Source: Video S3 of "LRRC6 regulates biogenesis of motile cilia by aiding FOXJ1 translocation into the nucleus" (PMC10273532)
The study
The authors made Lrrc6 knockout mice and examined motile cilia and the expression of cilia-related genes and proteins in mouse tissues. They also grew organoids from tracheal basal stem cells as a culture model of multiciliated airway cells.

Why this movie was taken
It is the wild-type organoid in a set of videos of cilia in organoids and in brain ventricles, from wild-type and knockout mice. Basal stem cells were isolated from mouse trachea at postnatal day 14, grown in Matrigel on Transwell inserts and differentiated in culture. For imaging, organoids in Matrigel were placed on a confocal plate and filmed on a Zeiss Axio Observer A1. Single greyscale panel; it looks like transmitted light, and no fluorescent marker is mentioned. The methods give 100 frames per second for acquisition; whether the file keeps every frame or plays at real speed is not stated. No clock or scale bar is visible in the first and last frames.

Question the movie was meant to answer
Is there ciliary movement in this organoid, and if so, where and with what pattern?

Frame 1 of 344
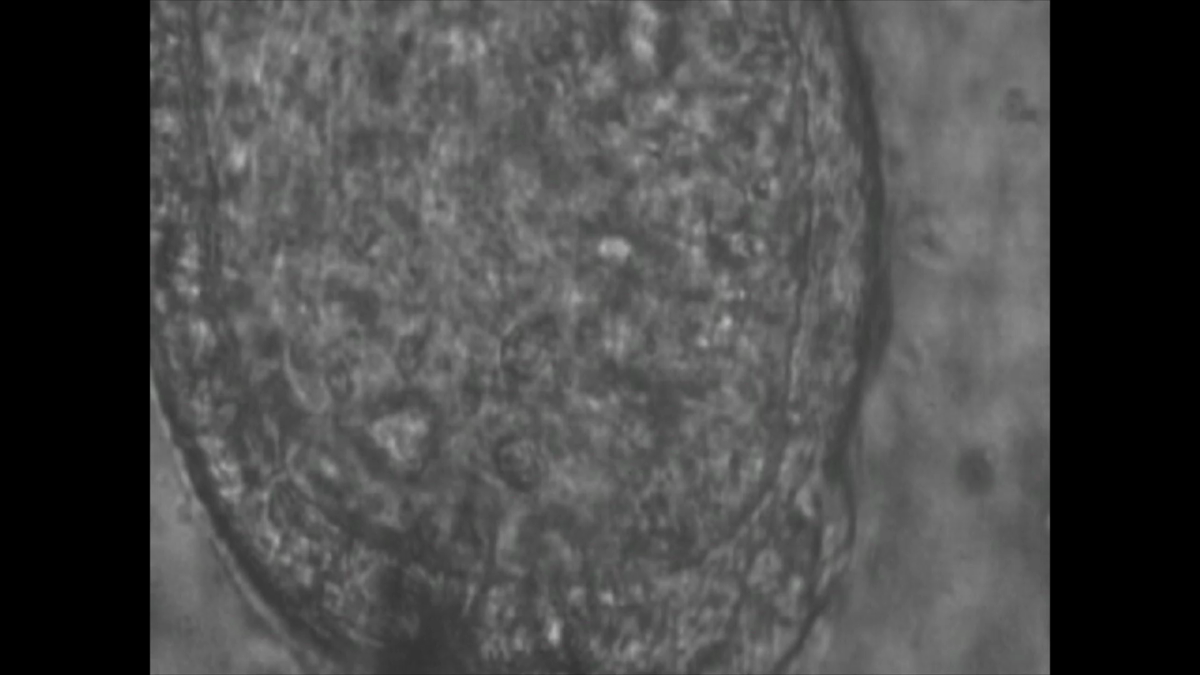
This organoid is a closed airway epithelium that tracheal basal stem cells have built in Matrigel. In tracheal organoids of this type, basal cells sit against the gel and give rise to secretory and multiciliated cells whose apical faces point into a central lumen. Each multiciliated cell carries many motile cilia, in which dynein arms hydrolyse ATP to slide the axonemal microtubule doublets, producing a bend that moves fluid and mucus. LRRC6 is known from other work to help assemble those dynein arms in the cytoplasm before they enter the cilium, so this wild-type organoid sets the reference for whether normal cilia beat here.

The epithelium looks intact: a smooth outer border meets the gel, and a second, inner contour runs roughly parallel to it along both flanks and around the rounded end. The band between them is probably the epithelial wall in profile, making the inner contour the likely apical surface, where beating should appear. The granular interior may combine luminal mucus and shed cells, suggested by a few rounded bodies, with wall cells above or below focus. Individual cilia cannot be resolved, and one still frame cannot show whether they are beating.

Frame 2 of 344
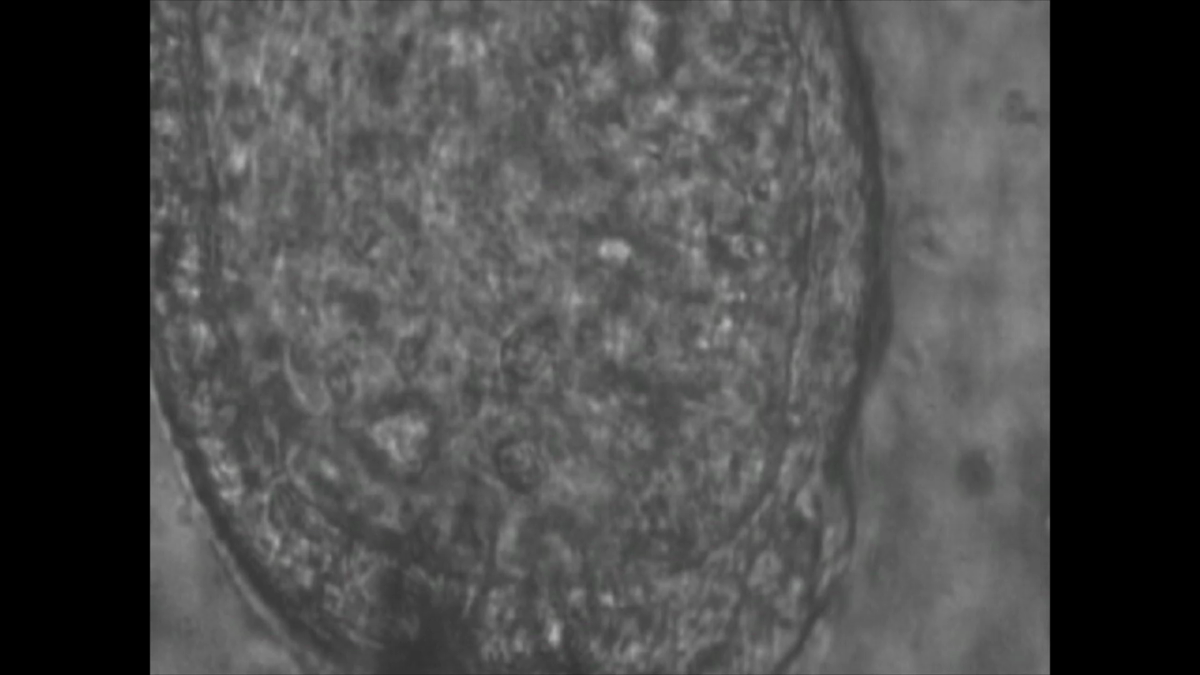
Parts of the epithelium are already active in this single step: the interior changes in discrete patches, probably groups of multiciliated cells seen face-on in wall above or below focus. Within these patches the texture changes about three to four times as much as in the wall band or the quiet interior between them, and about four times as much as in the gel. Image noise alone should not pick out such spots and leave similarly textured neighbours unchanged.

The wall, the inner contour, the rounded bodies and the compact bright body keep their arrangement, so nothing is contracting and no luminal particle is visibly carried along. Cilia that swing back and forth in place would do just this, altering local transmitted light without moving cell outlines. One step cannot show a rhythm, though, so trembling mucus or debris remains possible. The time per step is also uncertain: at 100 distinct frames per second it would be about 10 ms, a fraction of the beat of most mouse airway cilia (on average about 14 per second at room temperature and 19 at 37°C in excised tissue; PMC9178357).

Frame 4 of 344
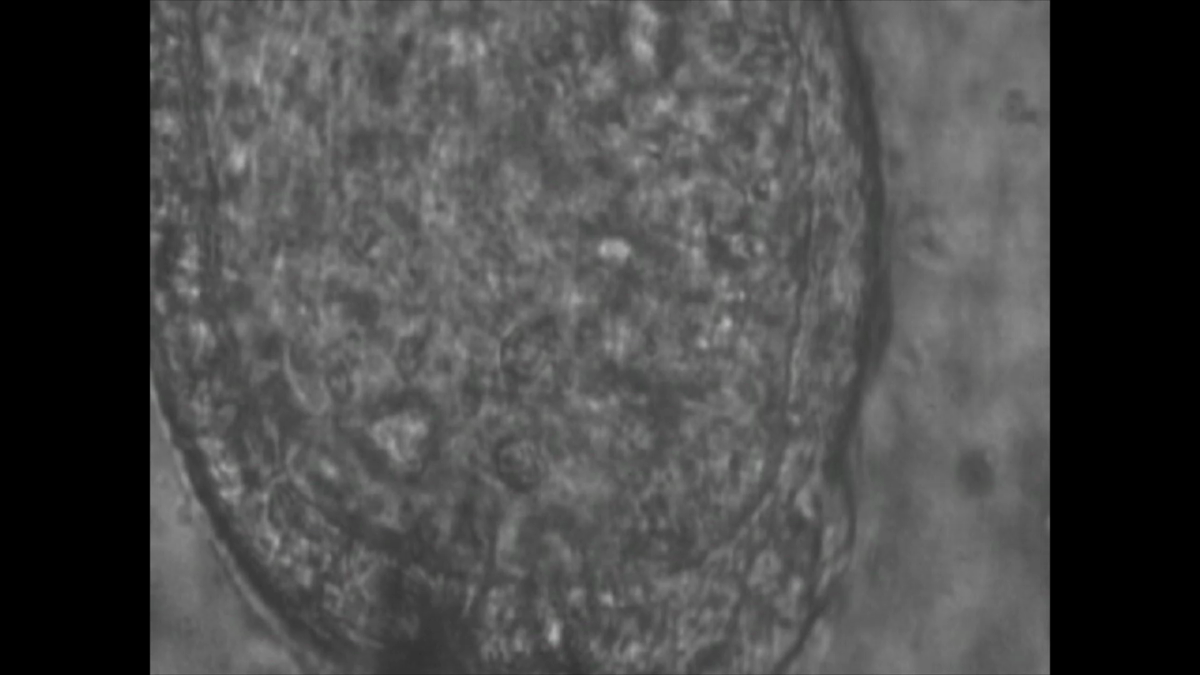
The same interior patches are active again, so the movement stays with particular groups of cells. The change recurs at the same spots while the wall band, the gel and the interior between patches vary about four to five times less, which is what cilia anchored to fixed apical surfaces would produce. Random noise would fall elsewhere each time, and a loose particle would move on.

The active patches lie inside the inner contour, several along the middle of the organoid and others nearer the flanks. They are therefore probably multiciliated cells viewed from above or below, with cells lacking moving cilia, perhaps secretory cells, between them. Individual strokes are not resolved, and no rhythm can be read from so few frames.

Luminal contents are not visibly carried along. So short a time would hide slow flow, and thick mucus could resist it.

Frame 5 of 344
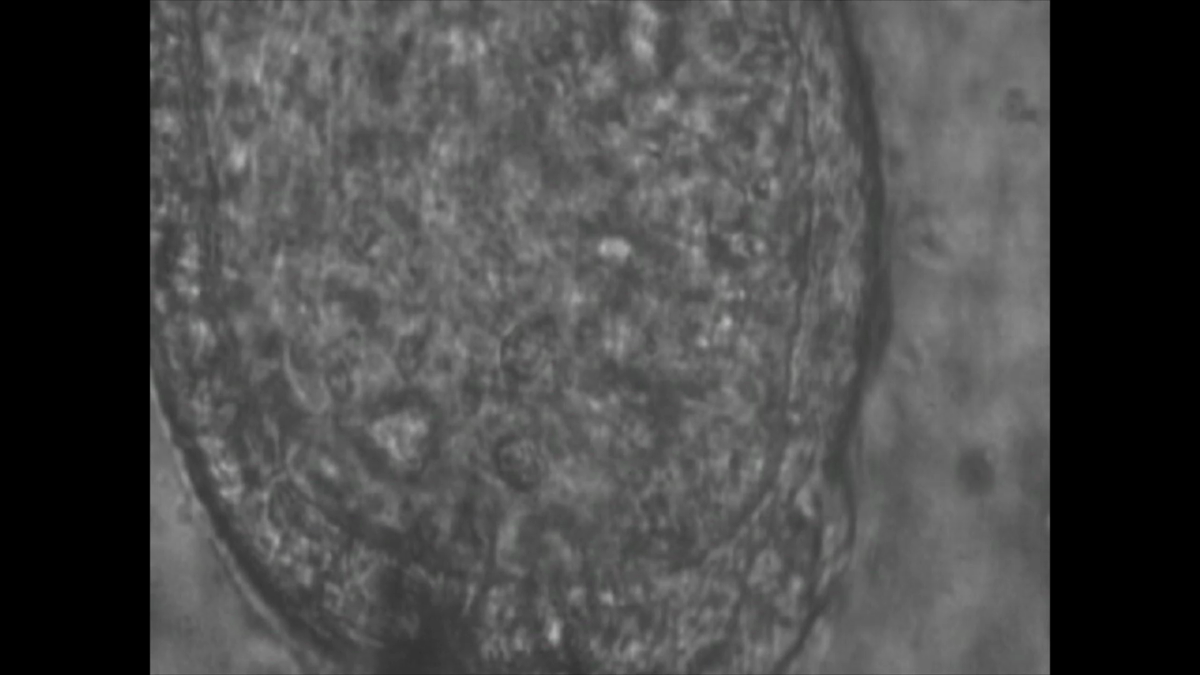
The active patches change once more at the same places, about four times as strongly as the wall, supporting cilia that move on fixed cells. The patches along the middle of the organoid, a rounded patch toward one flank and one close to the inner contour all take part, while the interior between them is quiet.

The whole scene, gel included, also jumps by a very small step in this frame. Because the gel moves with the epithelium, this comes from the recording and is neither contraction of the wall nor a ciliary tug. The wall and inner contour keep their outlines, and the rounded bodies and compact bright body keep their places relative to them, so nothing in the lumen is visibly being transported.

The patches have now changed in every step, but too few frames have passed to tell a regular beat from irregular trembling.

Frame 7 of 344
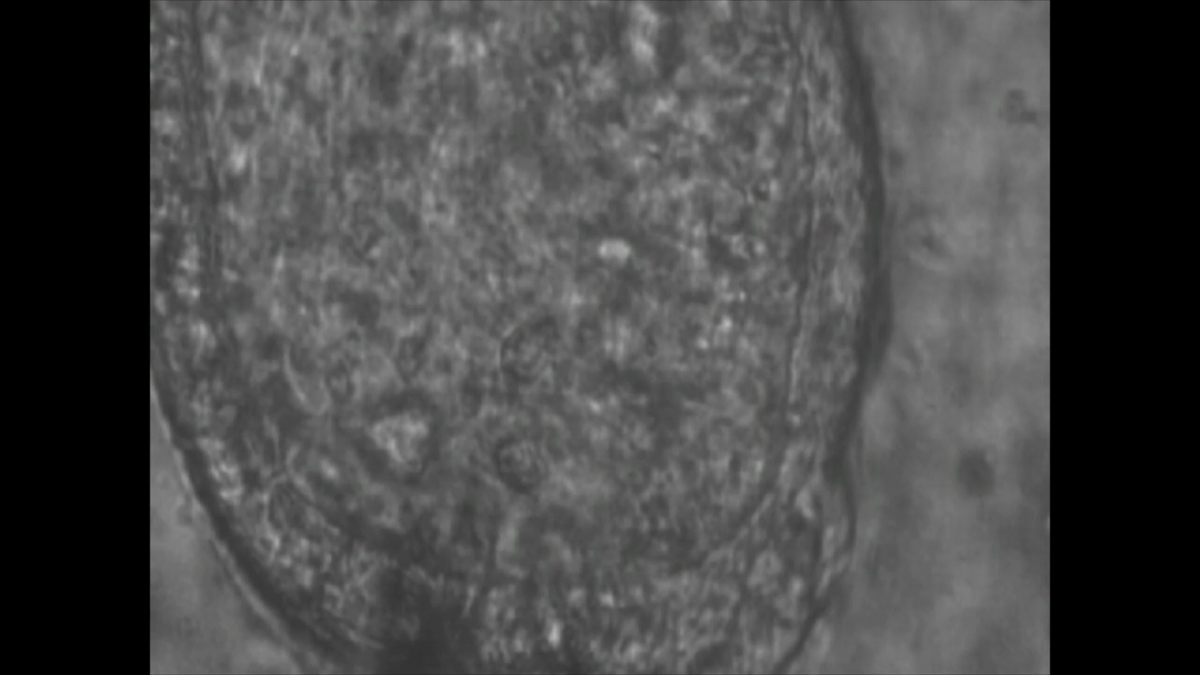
The interior patches keep moving in place, while the wall, the inner contour and the rounded bodies stay still. The change in the patches is more than four times that in the wall and about nine times that in the gel, so the activity belongs to particular groups of cells and not to the whole organoid. Face-on multiciliated cells remain the best explanation.

The compact bright body sits very slightly lower than in the previous view, but so do the epithelium and the gel: the scene has returned from its small jump. The body is therefore not being pulled by cilia or carried by flow.

One of these two steps only repeats the same picture, so just one new view of the cilia is added. Beat timing cannot be read from frame numbers alone, and the number of views is still too small to show whether each patch repeats at a regular interval.

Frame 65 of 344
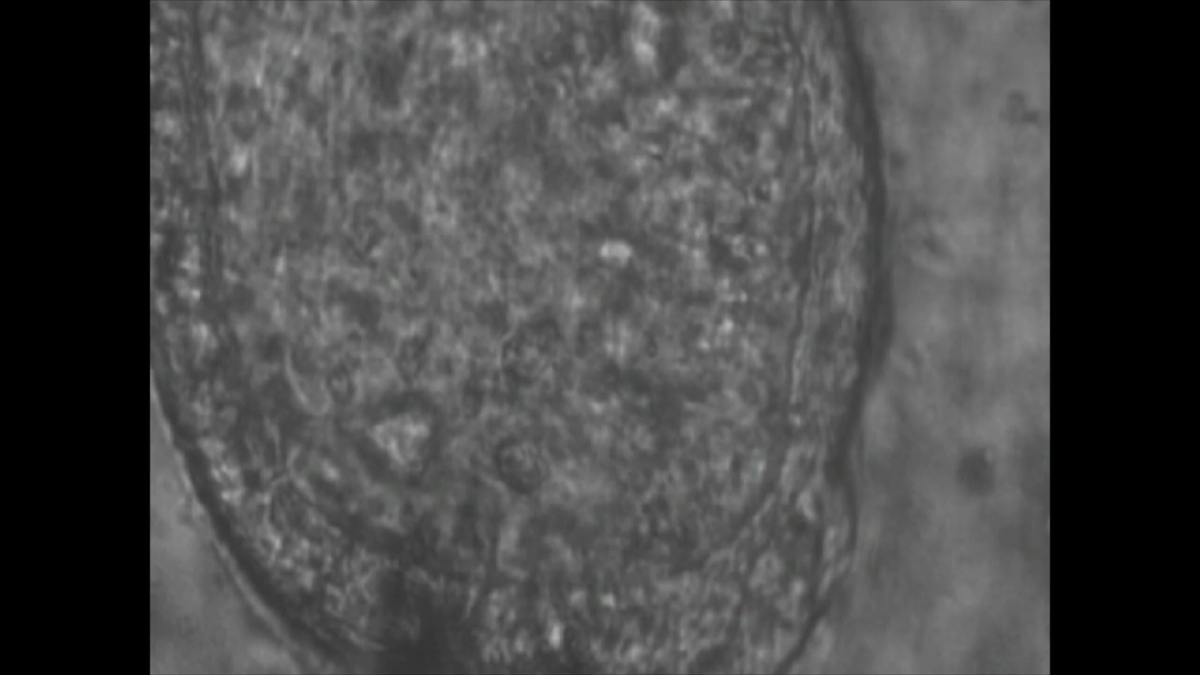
Ciliary beating is now the best reading of the active patches, because the movement in them is rhythmic. Each of several patches repeats at its own steady rate, between about one cycle every two and one every four distinct frames, while the wall band, the gel and the compact bright body show no such rhythm. A rounded patch toward one flank cycles about every 2.2 distinct frames, a patch nearer the rounded end about every 3.8. Different rates side by side argue against vibration, which would impose one rhythm on everything.

At 100 distinct frames per second these rates would be about 26 to 47 beats per second, well above the averages of about 14 at room temperature and 19 at 37°C for mouse airway cilia in other work (PMC9178357). The file therefore probably does not keep that frame rate, or sampling has distorted the rhythm, so no true beat frequency can be given.

The beating produces no bulk transport: the rounded bodies and bright body keep their places. In the central active region, however, a dark patch has become more distinct; it may be mucus, debris or a shed cell coming into focus. The organoid and gel drift slightly together.

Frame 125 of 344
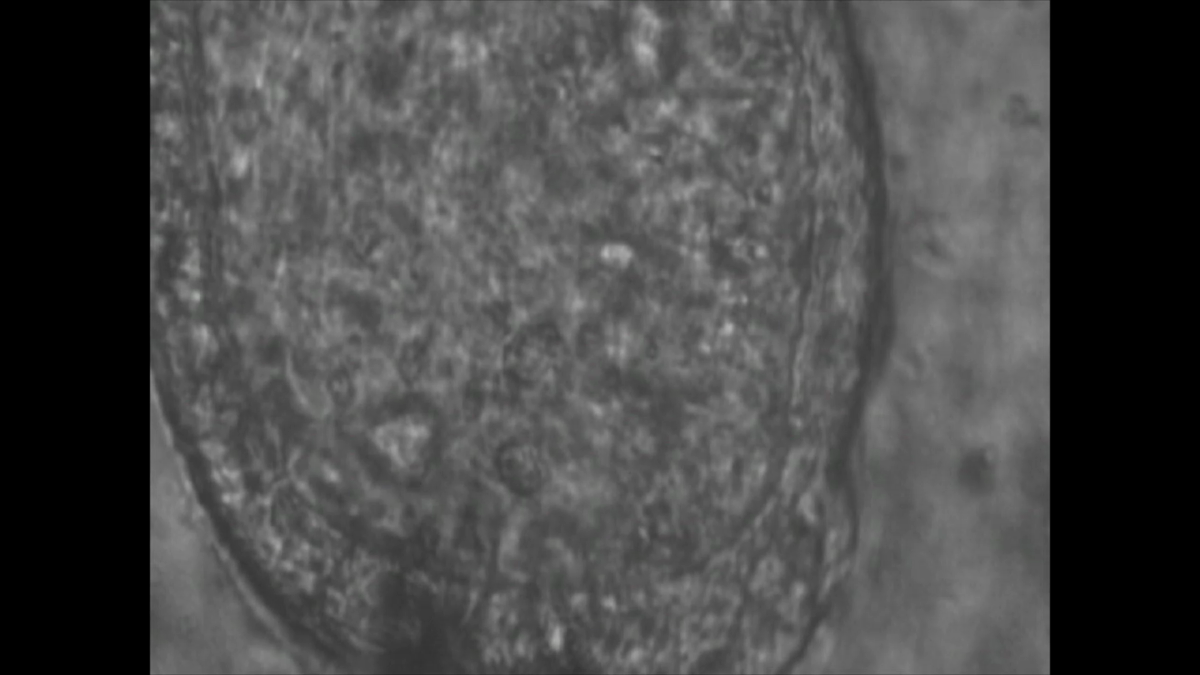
The patches of cilia go on beating steadily, each near its earlier rate, so the activity is sustained and not a brief twitch. The fastest patches still cycle about every two distinct frames and the slowest about every four, and the quiet tissue between them, the wall and the gel remain without this rhythm. Neighbouring groups of cells thus keep separate rhythms, as cilia do when no wave links the whole epithelium.

The compact bright body seems to dip and return in the last few frames, but the wall and the gel make the same small jump at the same moments. It is a movement of the recording, so it carries no information about ciliary pulling. The body otherwise holds its place relative to its neighbours and is probably attached to the epithelium or held in thick mucus.

The dark patch in the central active region stays nearly in place. No bulk luminal flow or contraction is visible, so the beating here moves little material in this plane.

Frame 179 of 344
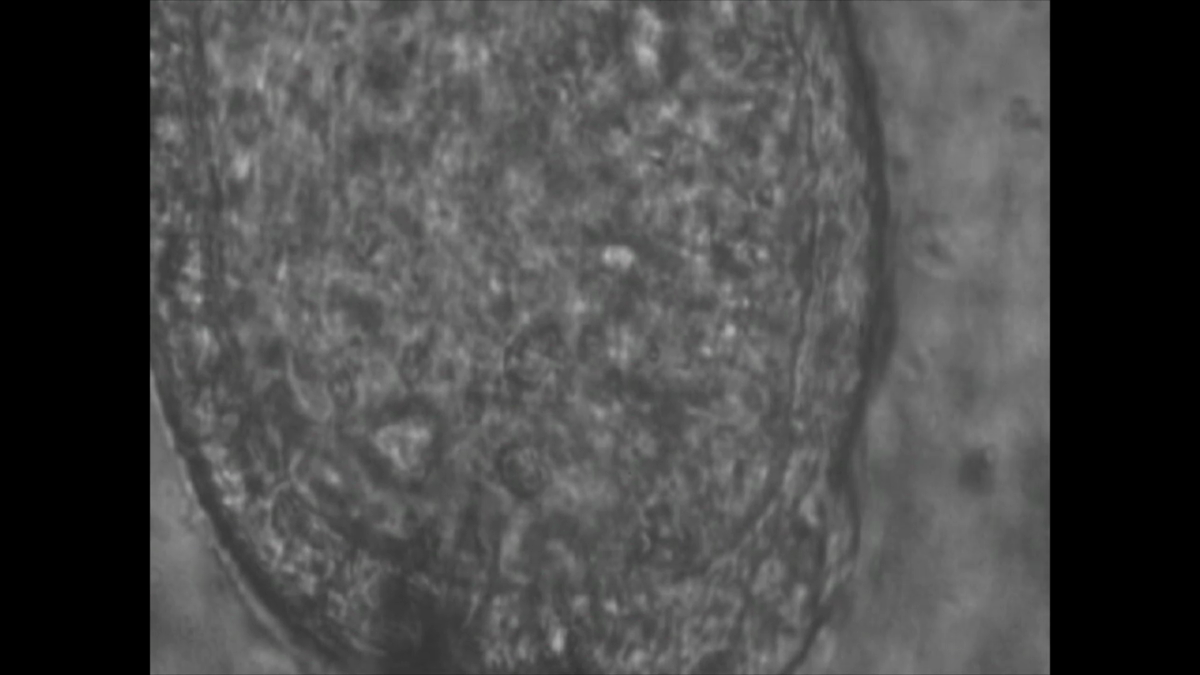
The multiciliated patches keep beating at unchanged rates, while the wall, inner contour and rounded bodies keep their arrangement. The rhythms have now persisted over many cycles, which favours sustained dynein-driven beating over debris shaken by chance. The stroke itself is still unresolved, and the inner contour shows no beating in profile apart from the activity that lies close inside it on one flank.

The organoid, its interior structures and the nearby gel sit very slightly lower together, a slow drift of the whole preparation and not ciliary pull. A large dark spot over the gel does not share this movement, so it is probably on the optics.

In the central active region the dark patch has become narrower and has begun to shift slightly relative to the fixed epithelium. This may be luminal material starting to move among beating cilia, but a change of focus across a sloping surface could look the same.

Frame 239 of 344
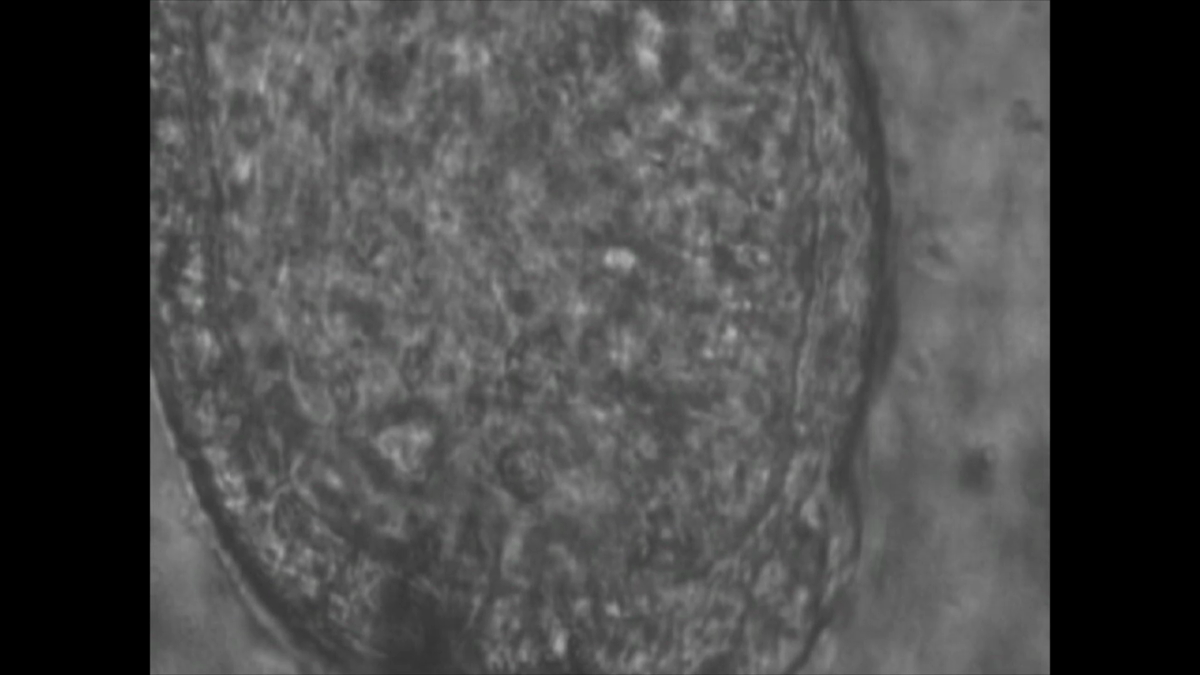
A dark, rounded body is moving through the central beating region, relative to an epithelium that otherwise keeps its arrangement. It developed from the dark patch already present there: over this interval it shifts toward the compact bright body by rather more than half that body's width and becomes rounder and more distinct, and a thin bright line now runs along its trailing side. The rest of the interior does not share this movement, so drift of the preparation cannot explain it.

The body is probably luminal debris, a mucus clump or a shed cell, and the line a mucus strand or cell edge. Cilia beating around it could be pushing it, which would make this the first sign of transport. A tilted structure coming into focus could also seem to slide sideways, so the cause is not settled.

The patches around it continue to beat at their separate, steady rates, and the wall and gel remain without rhythm. No organoid-wide stroke or wave is visible.

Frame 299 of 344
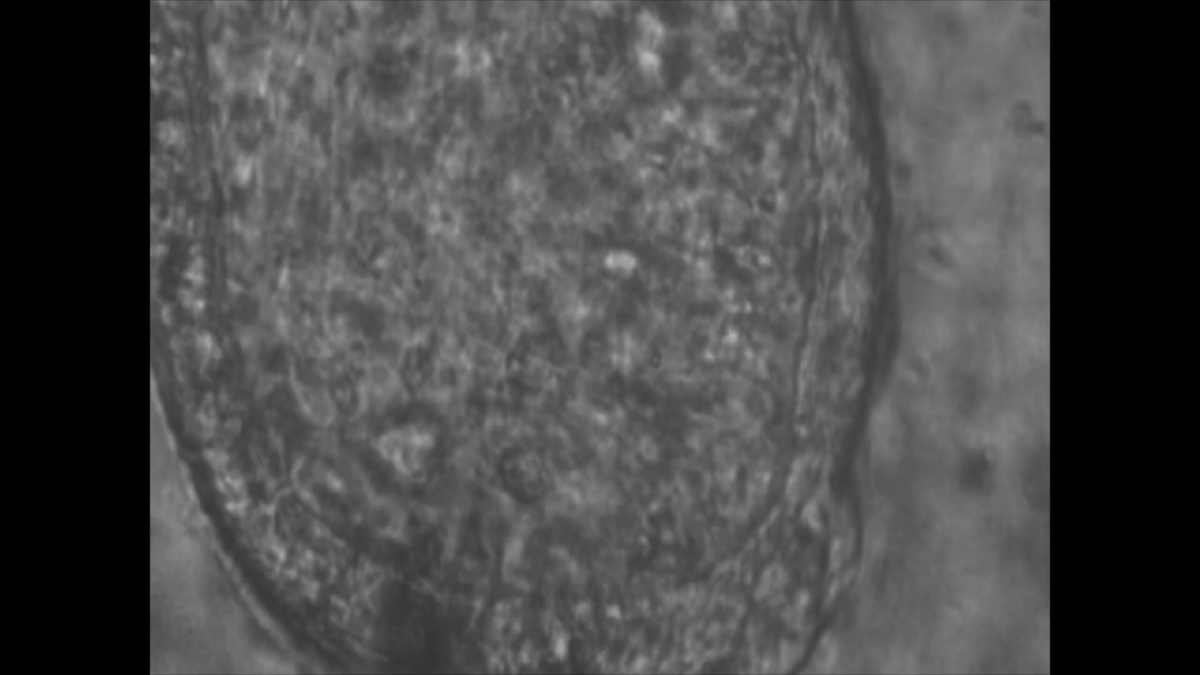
The dark body has moved on and has not vanished. It has shifted by about another half-width of the compact bright body in the same direction, past its frame 239 position, and has become drawn out and fainter; the spot it left has brightened again. The surrounding interior structures keep their arrangement, so this body moves independently of the epithelium.

Its slow, one-way course through a field of beating patches fits luminal material pushed by cilia, or creeping mucus. Its changing outline also fits a sloping object passing through the plane of focus, so transport by cilia remains a likely cause and not a demonstrated one.

The patches still beat at their own steady rates, between about one cycle every two and one every four distinct frames. The wall shows no such rhythm. The organoid and its gel again sit slightly lower together, a slow drift of the preparation, while the large dark spot over the gel stays put.

